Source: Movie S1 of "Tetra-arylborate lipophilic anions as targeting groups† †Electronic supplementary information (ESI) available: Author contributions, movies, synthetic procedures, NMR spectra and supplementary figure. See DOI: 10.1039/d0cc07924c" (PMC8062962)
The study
The authors make conjugates of tetraphenylborate (TPB), a negatively charged but fat-soluble ion, and test how they behave at artificial membranes, at membrane vesicles made from mitochondria, and with living cultured cells. Cells are negative inside relative to the medium, which matters for a charged compound.

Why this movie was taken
It is the live-cell test of one fluorescent conjugate, TPBCoumarin, in which TPB is linked to a coumarin dye. The cells are C2C12 (a mouse myoblast line), imaged by confocal laser scanning microscopy. There is one panel and one channel, shown in blue, taken here to be TPBCoumarin fluorescence; no second marker labels any organelle. TPBCoumarin (100 nM) is added at the 2-s mark of the video, and the cells are then incubated for a further 15 min. Frames are stated to be 10 s apart, played at 5 frames per second, so addition should fall about 100 s into real time. No clock or scale bar is described for the movie.

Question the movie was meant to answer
Does the fluorescence in and around the cells change after the compound is added, and if so when, where and in what pattern?

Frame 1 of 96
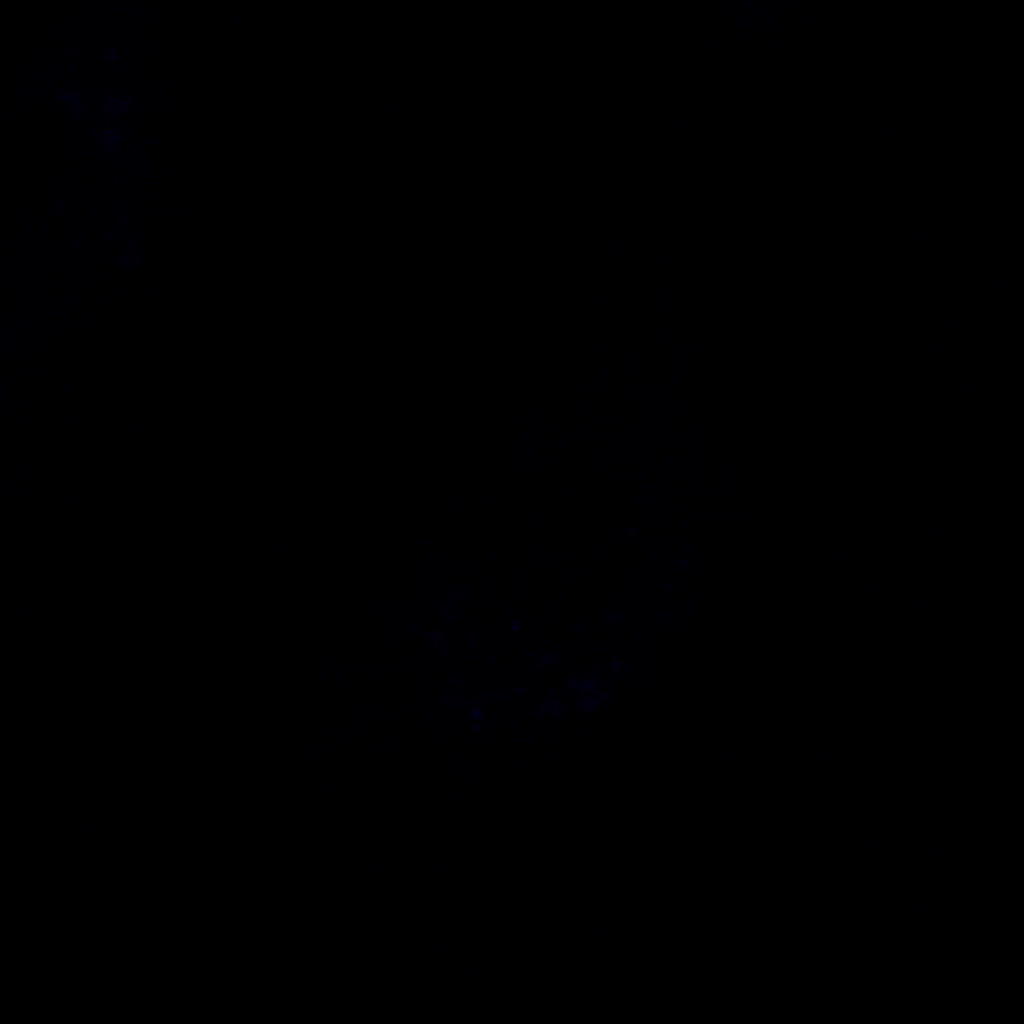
These C2C12 myoblasts are untreated, and they set the baseline for asking where a fat-soluble anion goes in a living cell. Ion pumps and channels keep the cytosol negative to the medium, and respiring mitochondria hold their matrix more negative still. Lipophilic cations exploit both voltages to accumulate in mitochondria, whereas an anion such as TPBCoumarin should be driven out of both compartments. TPB nevertheless spreads its charge over bulky phenyl groups, and in other work it binds lipid bilayers strongly and crosses them readily, helped by the membrane's positive internal dipole potential. The experiment therefore sets membrane affinity against electrical exclusion: the compound could stay at the plasma membrane, spread into internal membranes, or barely enter.

By the stated timing no TPBCoumarin is present yet, and the cells are almost dark, showing only after 16-fold brightening. The faint light is probably the cells' own fluorescence: NAD(P)H could supply the diffuse cytoplasmic haze, and lysosomes or lipofuscin the brighter granules clustered in the central cell and in the one at the edge of the field. The haze curves around darker areas that may be nuclei, though no marker confirms this. No continuous outline marks the plasma membrane, so later rim or internal labelling should stand out clearly.

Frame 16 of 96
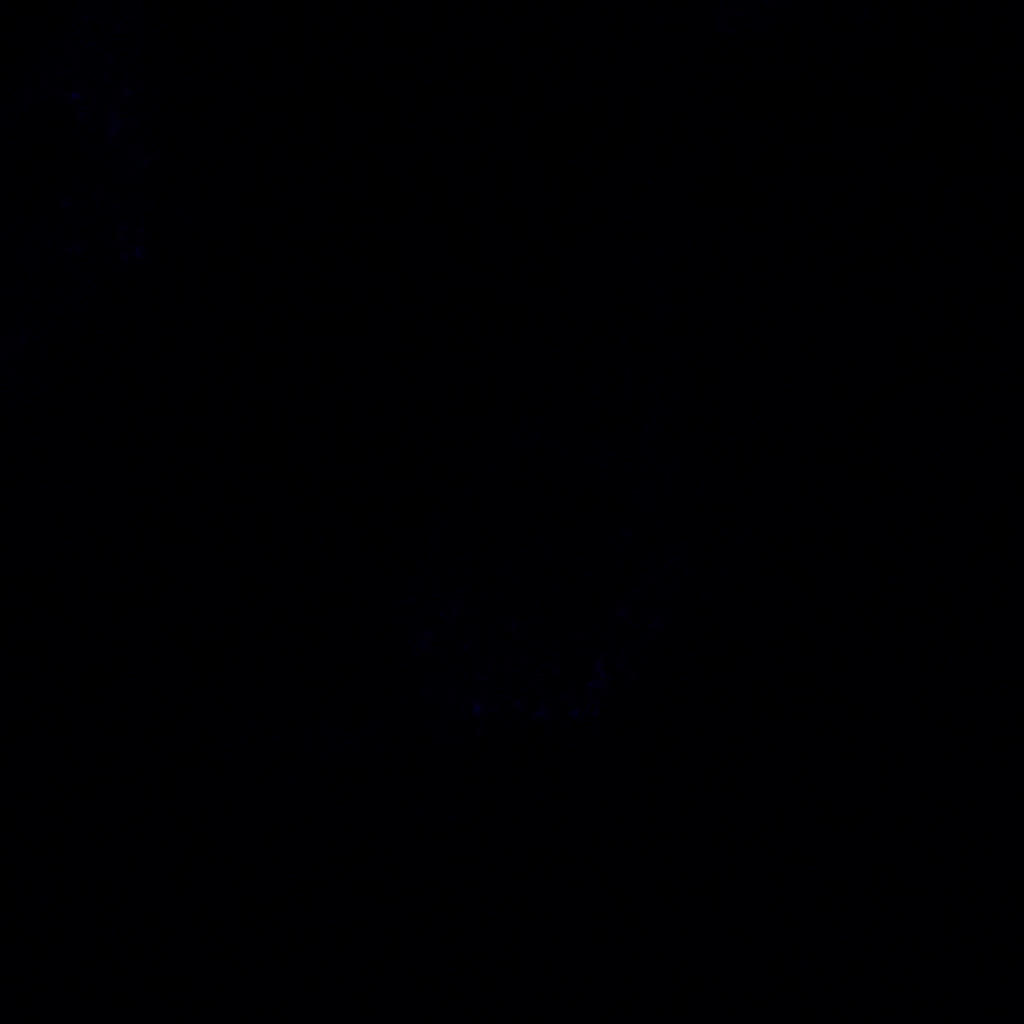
About 50 s after the stated addition, the C2C12 cells have not visibly accumulated TPBCoumarin: the cytoplasm and granules are about as dim as before, and no plasma-membrane rim has formed. What has risen is a very faint, even haze across the field, including the cell-free medium. This could be dissolved compound arriving from the point of addition, since 100 nM dye in water should be weak, but at this brightening a small shift in detector or video black level would look the same. If the compound has arrived, mixing and slow delivery of so dilute a dye to the membranes may be limiting uptake.

The granules in the central cell have regrouped along one side of a dark oval, now more fully framed by cytoplasmic haze and so more convincingly the nucleus. Their rearrangement without clear brightening fits moving autofluorescent lysosomes or endosomes, though a slight focus change could contribute.

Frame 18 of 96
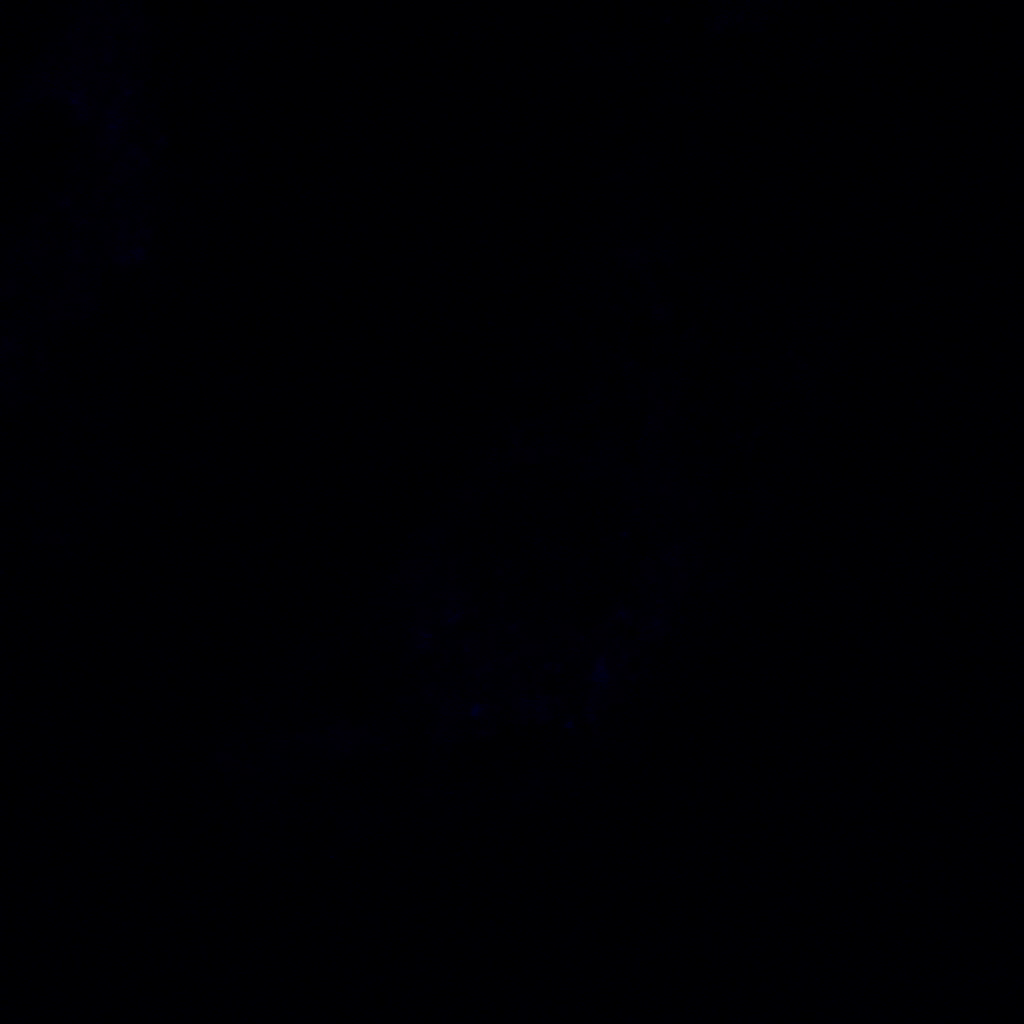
The C2C12 cells may now be taking up their first TPBCoumarin, about 70 s after the stated addition. Cytoplasmic signal rises slightly at first, then more clearly, in both the central cell and the cell at the edge of the field, filling in between granules that have hardly moved. The step is still tiny, and part of it coincides with a change in video compression, so a continued rise is needed to confirm it.

If real, the gain is internal: it surrounds the nucleus, still dark, and reaches into the cell's thin extensions, with no continuous plasma-membrane rim. That would suit an anion that crosses the plasma membrane and partitions into the larger area of internal membranes, where coumarin probably fluoresces more than in water. Voltage should oppose entry but need not prevent membrane binding. Endoplasmic reticulum, mitochondria and endosomes all remain candidates, because the pattern is too faint to separate them.

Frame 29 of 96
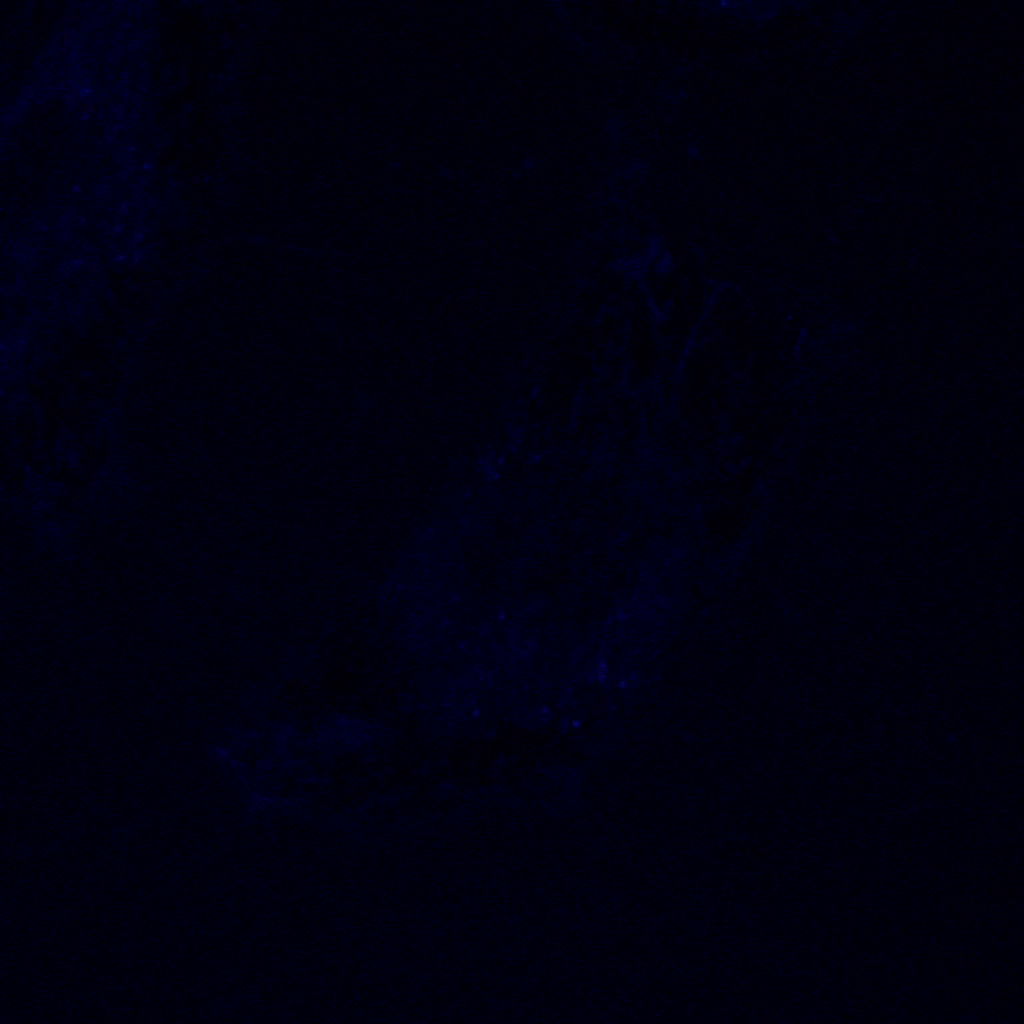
TPBCoumarin is now clearly entering all three C2C12 cells, about 3 min after the stated addition: the cytoplasmic rise suspected earlier has continued steadily above the medium. Only the last 10 s differ. The central cell's perinuclear excess over the medium roughly halves, the haze outside rises by about a third, and fine threads sharpen in its tapering extension, so the focal plane has probably dropped to the cell base rather than the cell losing dye. Evenly dissolved dye should not brighten as focus nears the glass, so part of the haze is probably anion adsorbed to the culture surface.

The bright cytoplasm around the nucleus probably reports dye held in membranes. Between it and the cell edge lie gaps about 2 µm wide that are dimmer than the haze outside. They could be organelle-free cytosol holding little free anion, as its negative voltage would favour, or vacuoles, and the cell may also exclude dye from the surface beneath it. The edge itself is a faintly labelled band about 2 µm wide, more like thin lamella than a plasma-membrane line. The threads resemble mitochondria or endoplasmic reticulum tubules; if mitochondria, membrane binding could label them despite their negative matrix. The nucleus remains dimmer but indistinct, perhaps from membranes beneath it.

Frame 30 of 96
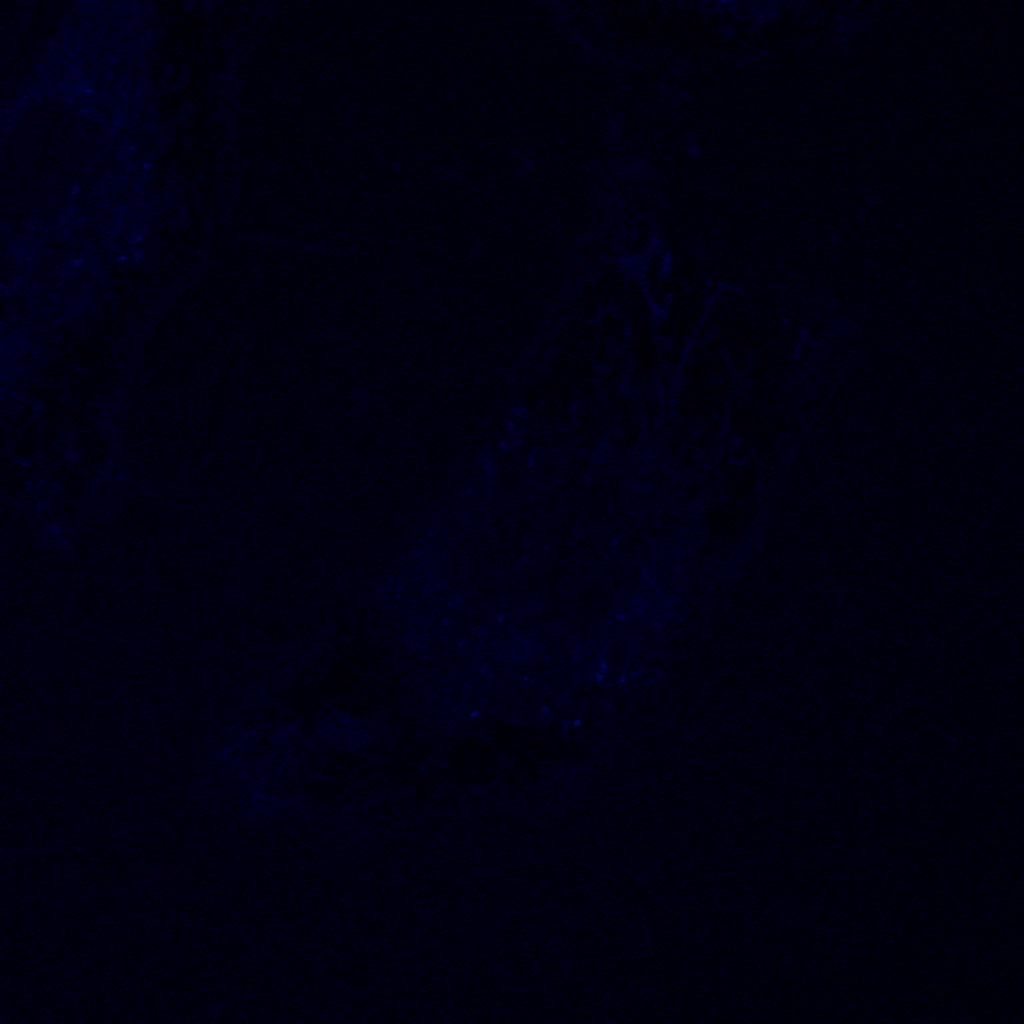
Over these 10 s the C2C12 cells show little gain in TPBCoumarin: focus stays at the cell base, where perinuclear signal barely exceeds the surface haze, and only the edge cell rises slightly. The uptake already seen therefore looks like gradual loading over minutes rather than a sudden entry. A slow supply of 100 nM dye to a large area of internal membrane could set that pace.

The threads in the central cell's tapering extension persist with the same branched layout and look slightly crisper, which makes them real organelles rather than noise. The sharpening could be more bound dye, but a small focus or compression change would do the same. Mitochondria and endoplasmic reticulum tubules both still fit. Granules beside the nucleus hold nearly the same positions.

The dark gaps inside the cell edge also persist, and the third cell at the edge of the field shows the same bright interior next to a darker zone. That suits dye bound to internal membranes with little free in the cytosol, though at this level part of the contrast comes from surface haze outside the cells. There is still no continuous bright plasma-membrane rim.

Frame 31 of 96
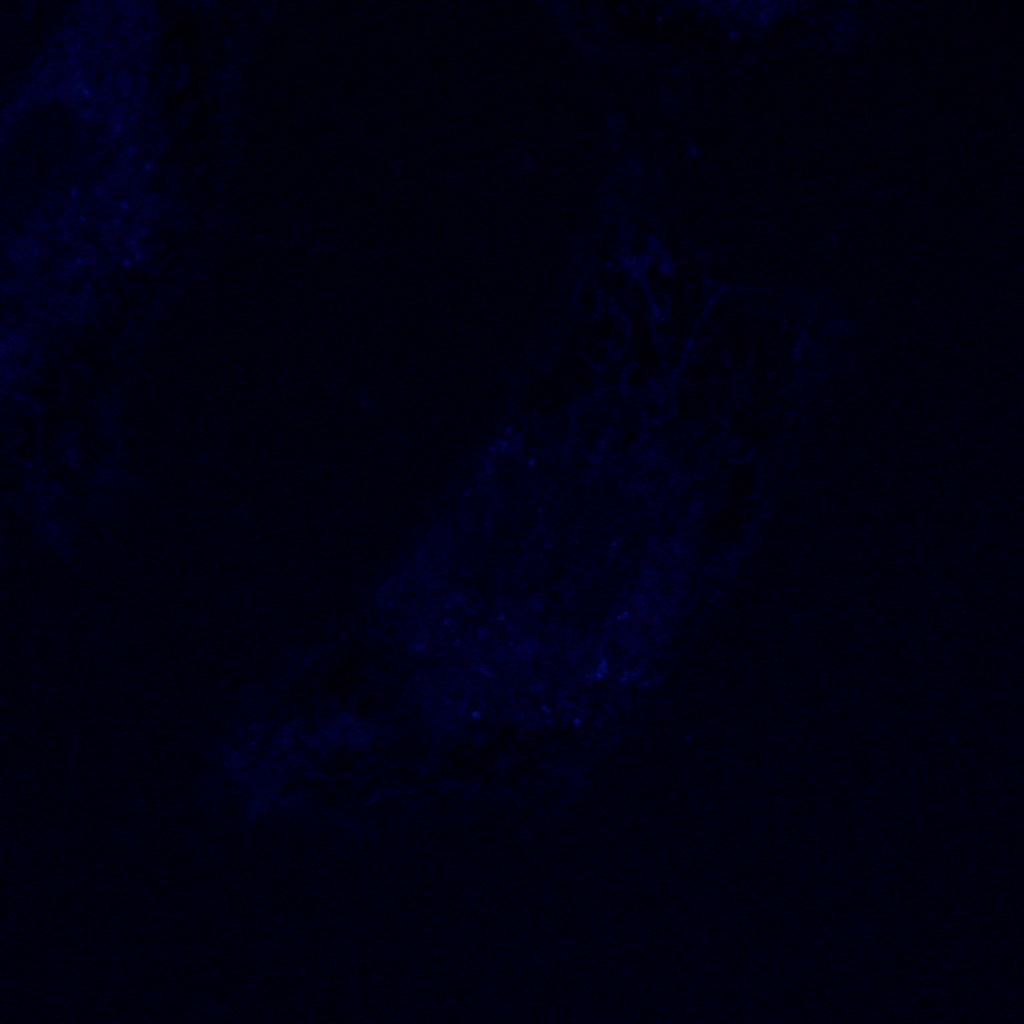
The C2C12 cells brighten over these 10 s, about 3 min 20 s after the stated addition, but this is mostly the view returning rather than faster binding. The central cell's perinuclear signal rises from barely above the haze to roughly the level it had before focus dropped to the cell base, while the haze outside hardly changes. The focal plane has probably begun to lift off the base, so any extra uptake in this step is small and cannot be separated.

The granules beside the nucleus stand out more but stay in place, so the signal there is not growing by vesicles moving in. They could be binding dye in their membranes on top of their original autofluorescence. No new spots appear near the cell edge, which gives no support for endocytosis as the main route and fits direct passage through membranes better, though faint vesicles could be missed.

The branched threads also persist between dark gaps, as expected for membrane-bound dye, and the edge cell's presumed nucleus remains dark.

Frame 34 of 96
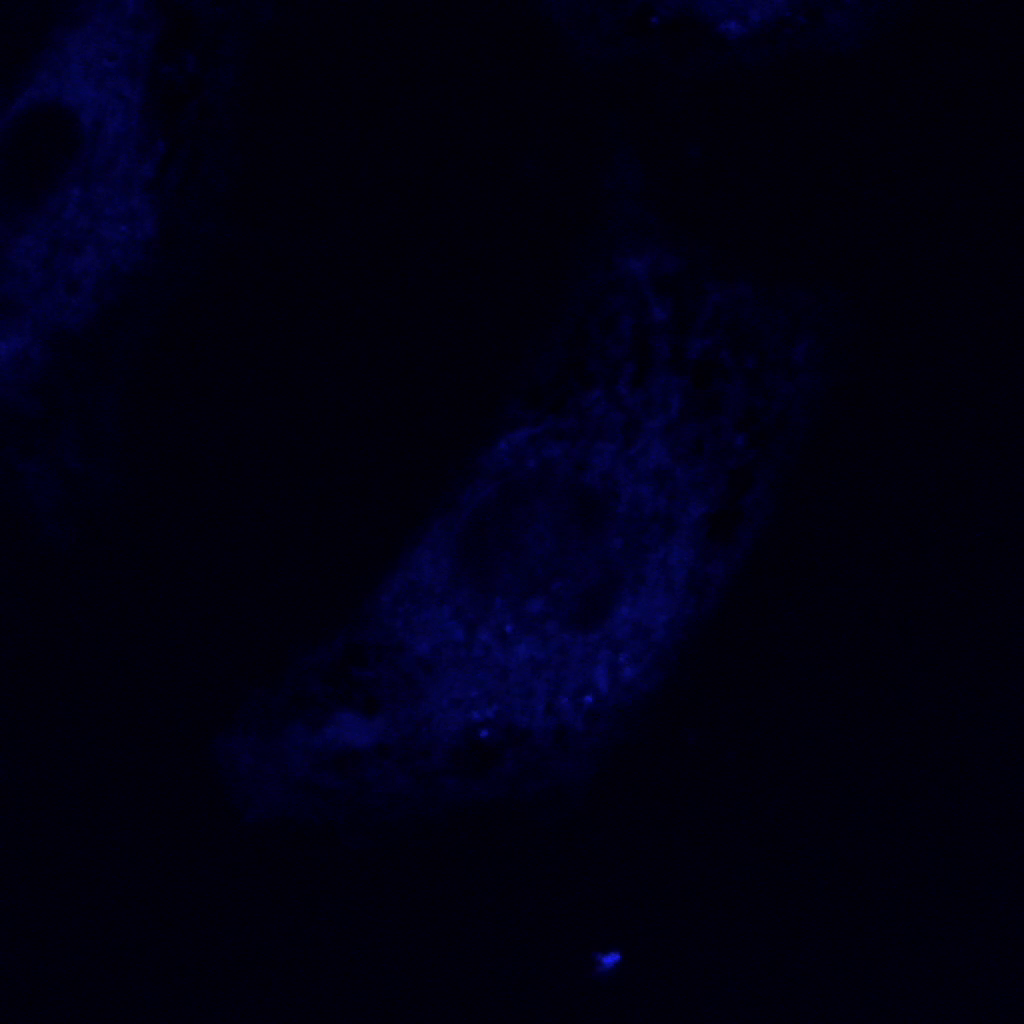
The C2C12 cells now hold visibly more TPBCoumarin, about 3 min 50 s after the stated addition. Cytoplasm in the central and edge cells brightens through successive frames while the haze outside falls by about a quarter. A rising focal plane explains both the fall and part of the gain: the edge cell's basal granules fade and the branched threads soften as both nuclei sharpen. Haze that dims when focus leaves the glass again suggests that some anion coats the culture surface. Once the haze has settled, the cells still gain in each frame, and that part is uptake.

The section through the nuclei strengthens the internal-membrane reading. Dye fills a dense, mottled cytoplasm around the nucleus but stays low inside it, as expected if it binds membranes, which the nuclear interior lacks. Endoplasmic reticulum and crowded mitochondria would both look like this. The plasma membrane still shows no distinct rim, so it is not the dominant store.

A bright particle drifts through the medium below the central cell. It may be aggregated compound or dye-coated debris, and it has not reached the cell.

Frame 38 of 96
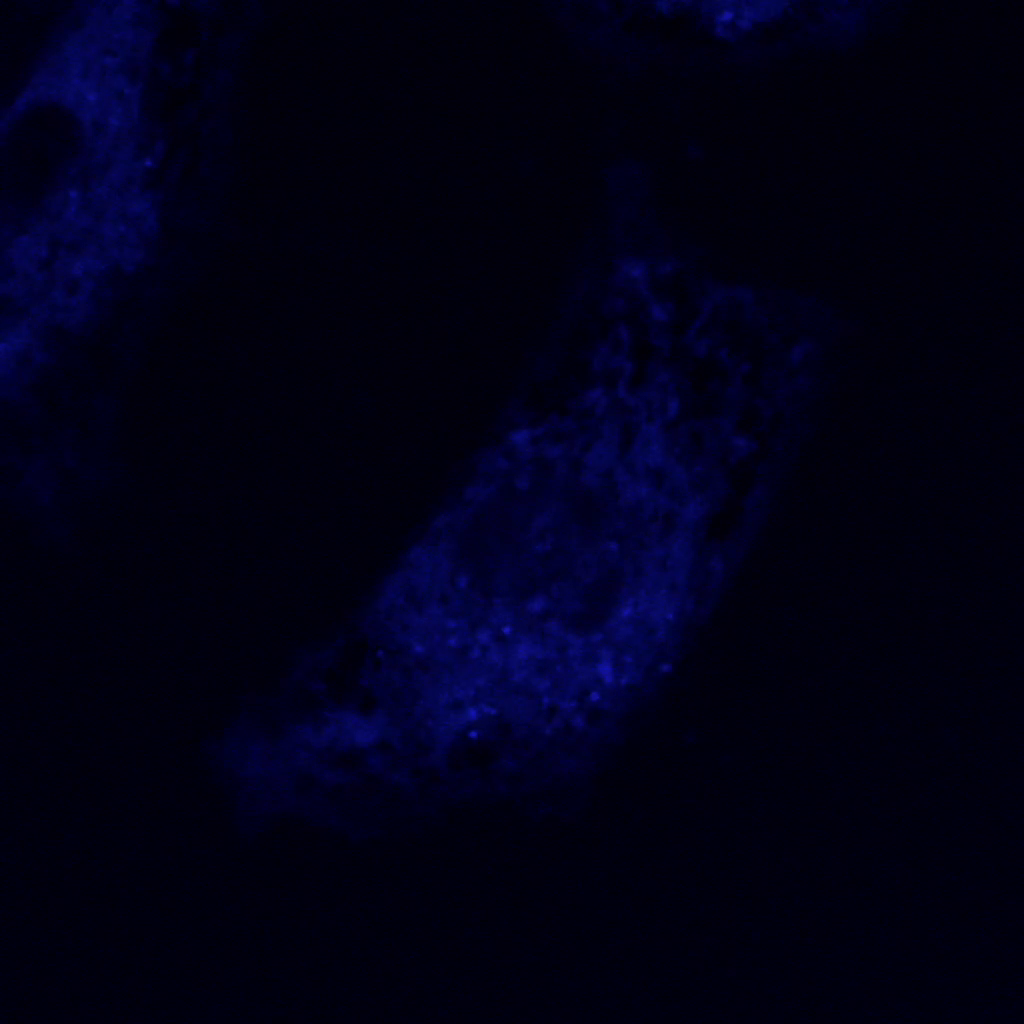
The C2C12 cells keep loading TPBCoumarin, about 4.5 min after the stated addition. All three brighten by a third or more above the medium over 40 s. The haze outside rises too, by about a fifth, but remains several times dimmer than the cytoplasm, so the dye is being concentrated in the cells. Most still gathers around the nucleus, where membranes are densest, and the central cell's thin edge and narrow process also gain. The edge signal could come from plasma membrane or sparse internal membranes. Dark gaps inside the cytoplasm persist.

More small spots appear around the central nucleus, probably endosomes or lysosomes binding dye, although endocytic delivery is possible. Threads sharpen as the nucleus becomes less distinct, so a slight shift toward the cell's base may add to these changes and to the haze. The threads could still be mitochondria or endoplasmic reticulum. The drifting particle leaves view without visibly reaching a cell, so it does not explain this broad loading.

